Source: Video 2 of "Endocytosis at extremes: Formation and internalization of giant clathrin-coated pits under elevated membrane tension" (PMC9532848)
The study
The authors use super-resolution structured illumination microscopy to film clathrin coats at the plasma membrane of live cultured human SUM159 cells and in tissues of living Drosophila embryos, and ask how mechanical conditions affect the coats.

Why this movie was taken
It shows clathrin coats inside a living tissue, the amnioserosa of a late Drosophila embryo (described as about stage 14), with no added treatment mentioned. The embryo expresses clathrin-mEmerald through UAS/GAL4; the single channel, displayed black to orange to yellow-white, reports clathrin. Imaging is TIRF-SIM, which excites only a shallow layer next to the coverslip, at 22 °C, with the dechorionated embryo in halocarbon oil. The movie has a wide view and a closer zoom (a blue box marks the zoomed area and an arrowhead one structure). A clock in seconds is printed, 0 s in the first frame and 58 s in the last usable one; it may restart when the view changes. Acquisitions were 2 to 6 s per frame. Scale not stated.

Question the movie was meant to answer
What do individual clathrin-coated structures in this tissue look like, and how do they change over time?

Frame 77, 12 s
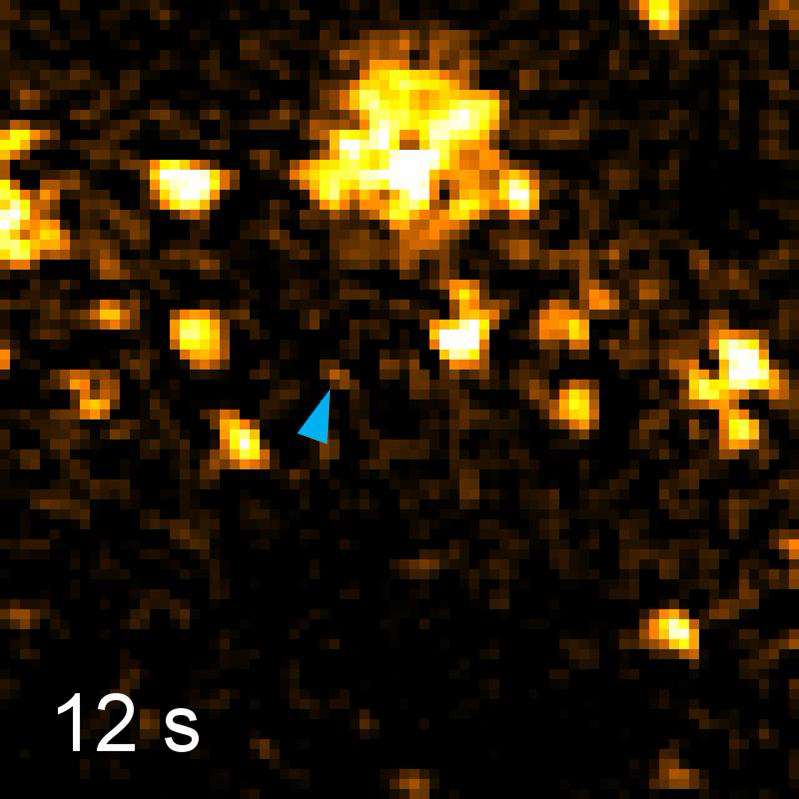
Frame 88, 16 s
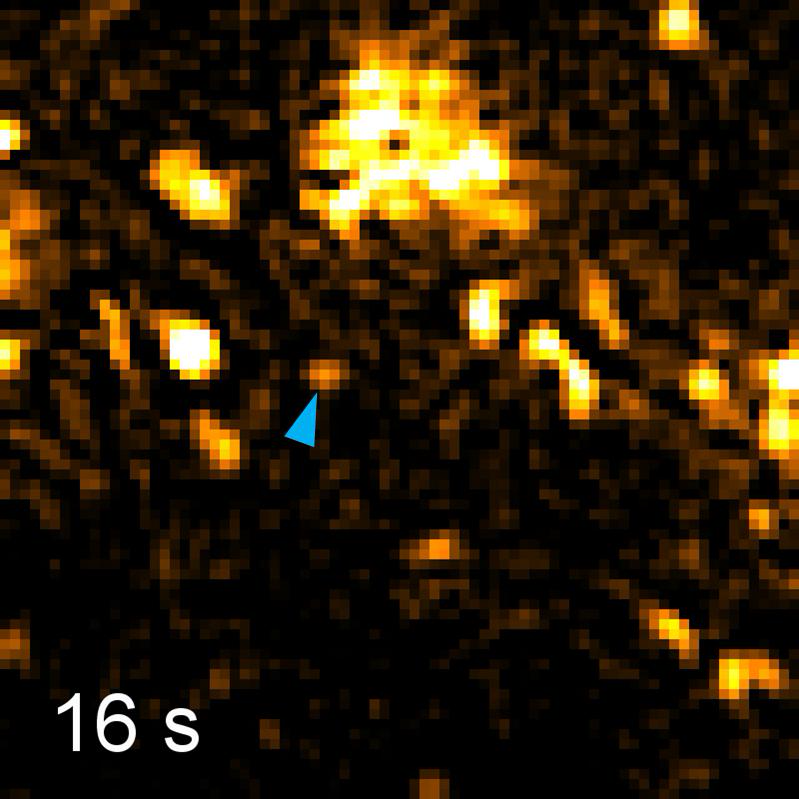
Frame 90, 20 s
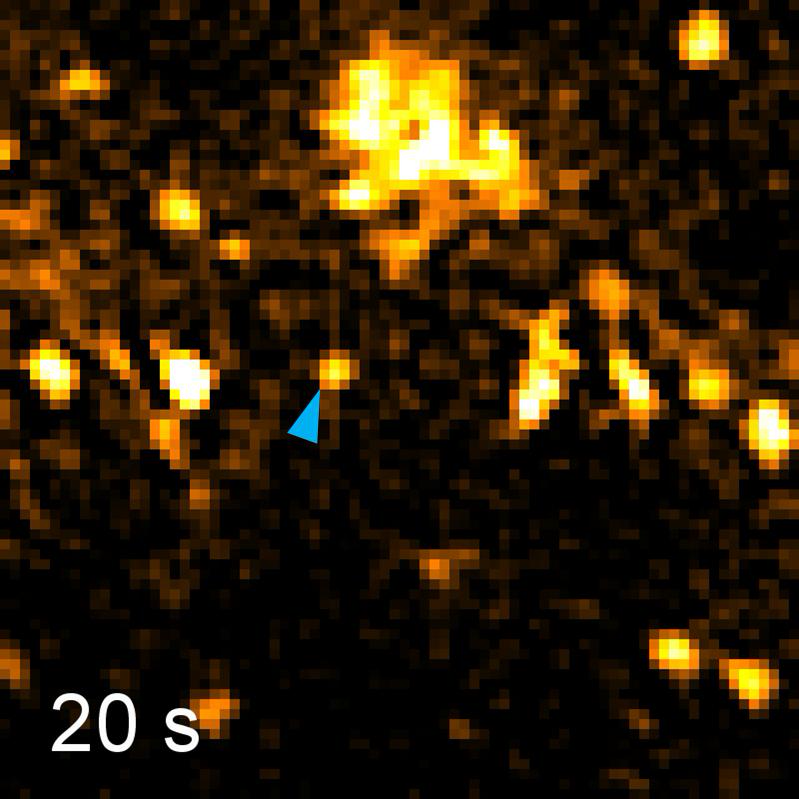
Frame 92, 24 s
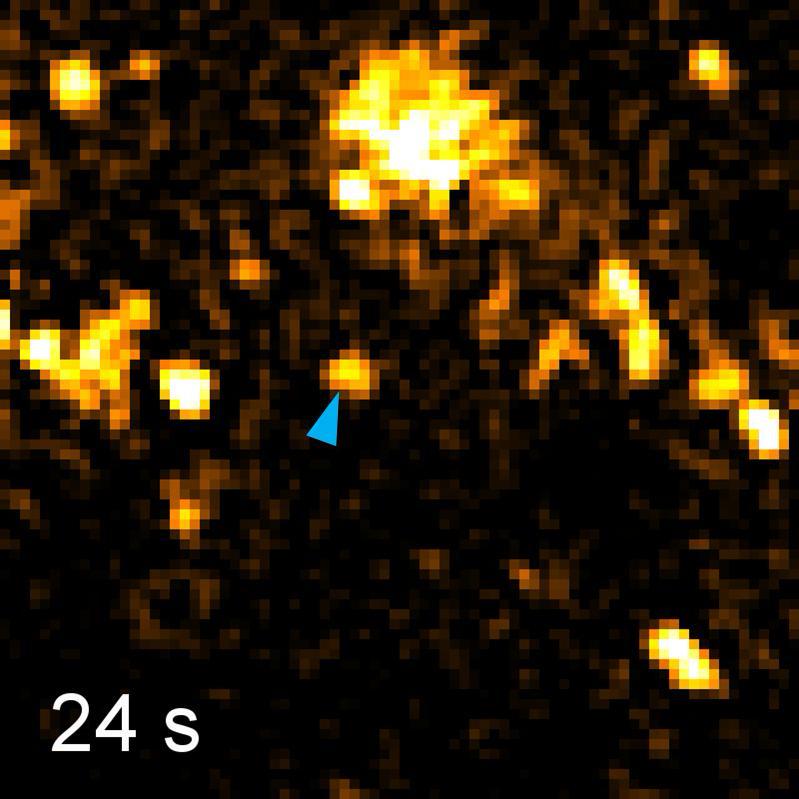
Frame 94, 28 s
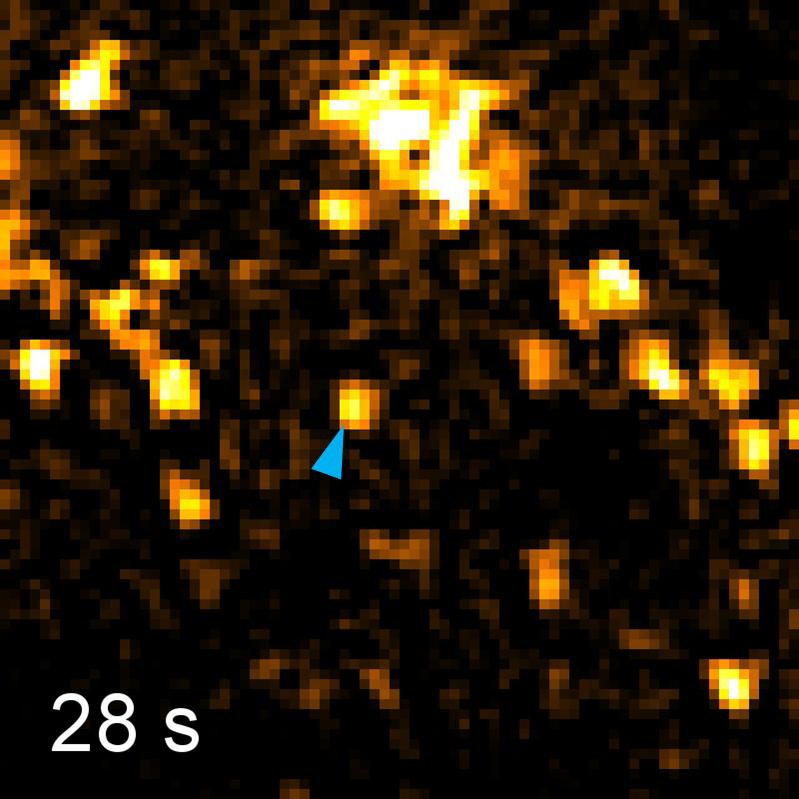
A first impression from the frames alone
The tracked coat widens as it gains clathrin and is ring-like before its maximum, with no sustained narrowing. Seen: clathrin is near background at 12 s and grows to 24 s. The footprint broadens to about 34-38 s. The centre no longer outshines the rim from 34 s, and the centre is a dim hole at 40 s. Clathrin peaks at 44 s and is nearly gone by 50 s. Known: a large flat lattice that bends late should shrink in projection. Inference: this coat may curve while it grows, so the final projected area is approached from below. The ring is barely resolved and closed in one image only.

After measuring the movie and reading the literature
A clathrin pit widens as it grows
In a living fly embryo, one clathrin-coated pit gets brighter and wider and briefly looks like a faint ring before it fades, which matches what the authors already describe, though these pictures alone cannot show when the membrane bends.

First, what could not be tested: whether the coat is curved. That needs axial information or raw SIM data, and this movie has neither. The claim below concerns one coat.

That coat is a clathrin-coated pit on an amnioserosa cell. With held frames counted once, its signal rises from 334 at 12 s to 3995 at 44 s and drops to 703 at 50 s. Its area above half maximum grows from 8 pixels at 20 s to 17 at 30-32 s and 24 at 34 and 38 s. A shallow central dip appears before the signal maximum: centre/max is below 0.92 in 4 of the 8 frames from 34 to 48 s, deepest at 40 s (0.82), and absent at 36 s. So widening is confirmed, the ring is weak, and 'no sustained narrowing' is not established: area ends at 17 (trend from 34 s, p=0.105).

The widening is not a focus or display effect. In 295 isolated spot measurements from the same zoom, median area stays at 12-15 pixels, and simulated clipping of a brightening point gives much less growth. In 281 selected wide-view coats the mean profile widens from 1.80 to 2.17 pixels and then narrows about 6%, to 2.04. A cruder measure on 844 tracks, RMS radius, showed no net widening. These disagree, so the population evidence is modest.

The mechanism stays open. A coat flat to full size that then closes should reach about 35 pixels and fall to about 20 in my simulation; that extreme is disfavoured, though not excluded. A coat flat for half its area has almost the same footprint as a fully curved one (21 against 20 pixels). My simulation also gives a 60 nm curved coat no dip at all, while flat discs sometimes show one by noise, so the dip does not prove a raised apex. The simulation uses an assumed pixel size and blur.

The source paper already says this: the ring follows an increase in footprint and no flat-to-curved transition is needed, with time series from cultured cells in Figures 1 and 3, averaged embryo pits in Figure 4F, and this very pit captioned as growth and internalisation. Its stronger evidence, two illumination depths at once, comes from cultured cells. The field disagrees: PMC9929656 finds flat assembly to about half the area before bending, and PMC8976038 finds both routes. The authors' earlier embryo paper could not be opened.

Verdict: a mostly correct description of one coat, an inference this movie cannot decide, and nothing new beyond one unplotted curve.

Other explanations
1. Flat to about half the area, then bending while growing. Predicts nearly the same footprint; reported for fixed cells in PMC9929656. About 35%; it overlaps with the best explanation, since bending also starts before the maximum.
2. The dip is noise or SIM reconstruction. For: it is 1-2 pixels deep, absent at 36 s, a single closed ring at 40 s; 3 of 103 bright control measurements show one; flat discs give centre/max <0.83 in up to 0.22 of renderings (75 nm, 80 nm blur). Against: 4 of 8 frames, three of them consecutive (38-42 s), and point sources give 0 of 60. About 25%. The widening survives.
3. Full flat assembly then bending at constant area. Needs a large fall in footprint at constant signal; area fell 24 to 17 px at 38-48 s (p=0.105 over 34-48 s), smaller than the simulated 35 to 20. Disfavoured, not excluded: about 15%.
4. Defocus, tissue motion or display clipping. Neighbours do not widen and simulated clipping is too small. Below 5% for the widening. In the wide view the width also tracks brightness, so clipping may contribute there.
5. Another coat merging or overlapping. No second spot is seen joining, but one lies close above it at 32-44 s. About 5-10%.

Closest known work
Nearest opened: PMC9532848, the source: same sequence and same conclusion; what is left as new is only the width and signal curve of this one coat. PMC11414472 (Willy et al. 2021, cited by the source for embryo pits): tried, not in the open collection; as summarised in PMC9929656, increasing projected area over time in live 2D super-resolution, concluding constant curvature. PMC9929656 (opened): fixed-cell 3D super-resolution; flat to about 50% of area, then bending while growing; projected area falls 31,000 to 13,000 nm2; says its data are incompatible with constant curvature. PMC8976038 (opened): STAR microscopy in Cos-7; both modes, simultaneous curvature favoured in shorter-lived coats. PMC5789089 (opened): pol-TIRF; bending during or after assembly. PMC5856840 (abstract only): curvature begins at about 70% of clathrin content.

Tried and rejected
Tests the claim needs that could not be run: axial position or polarised TIRF for this coat (single channel, no raw data); other SIM reconstructions (no raw data); aligned averages of small pits at zoom resolution (only one zoom).
Tried: matching the zoom to the wide view to remeasure the same coat, best correlation only 0.59, multi-scale retry returned nothing. 844 wide-view tracks by RMS radius showed no growth in width (2.38 at start, 2.31 mid, 2.38 px at end) although the half-width of their mean profile rose 1.95 to 2.05 px; I think neighbours and noise inflate RMS in dim frames, but this is an untested reading and the RMS result goes against the claim. I then used mean profiles of 281 tracks selected for a growth phase, a selection that favours bright-equals-wide. No mean ring in the wide view; no known ring was used there as a positive control, so that absence proves nothing. Display clipping as the whole cause of widening: simulated, too small.

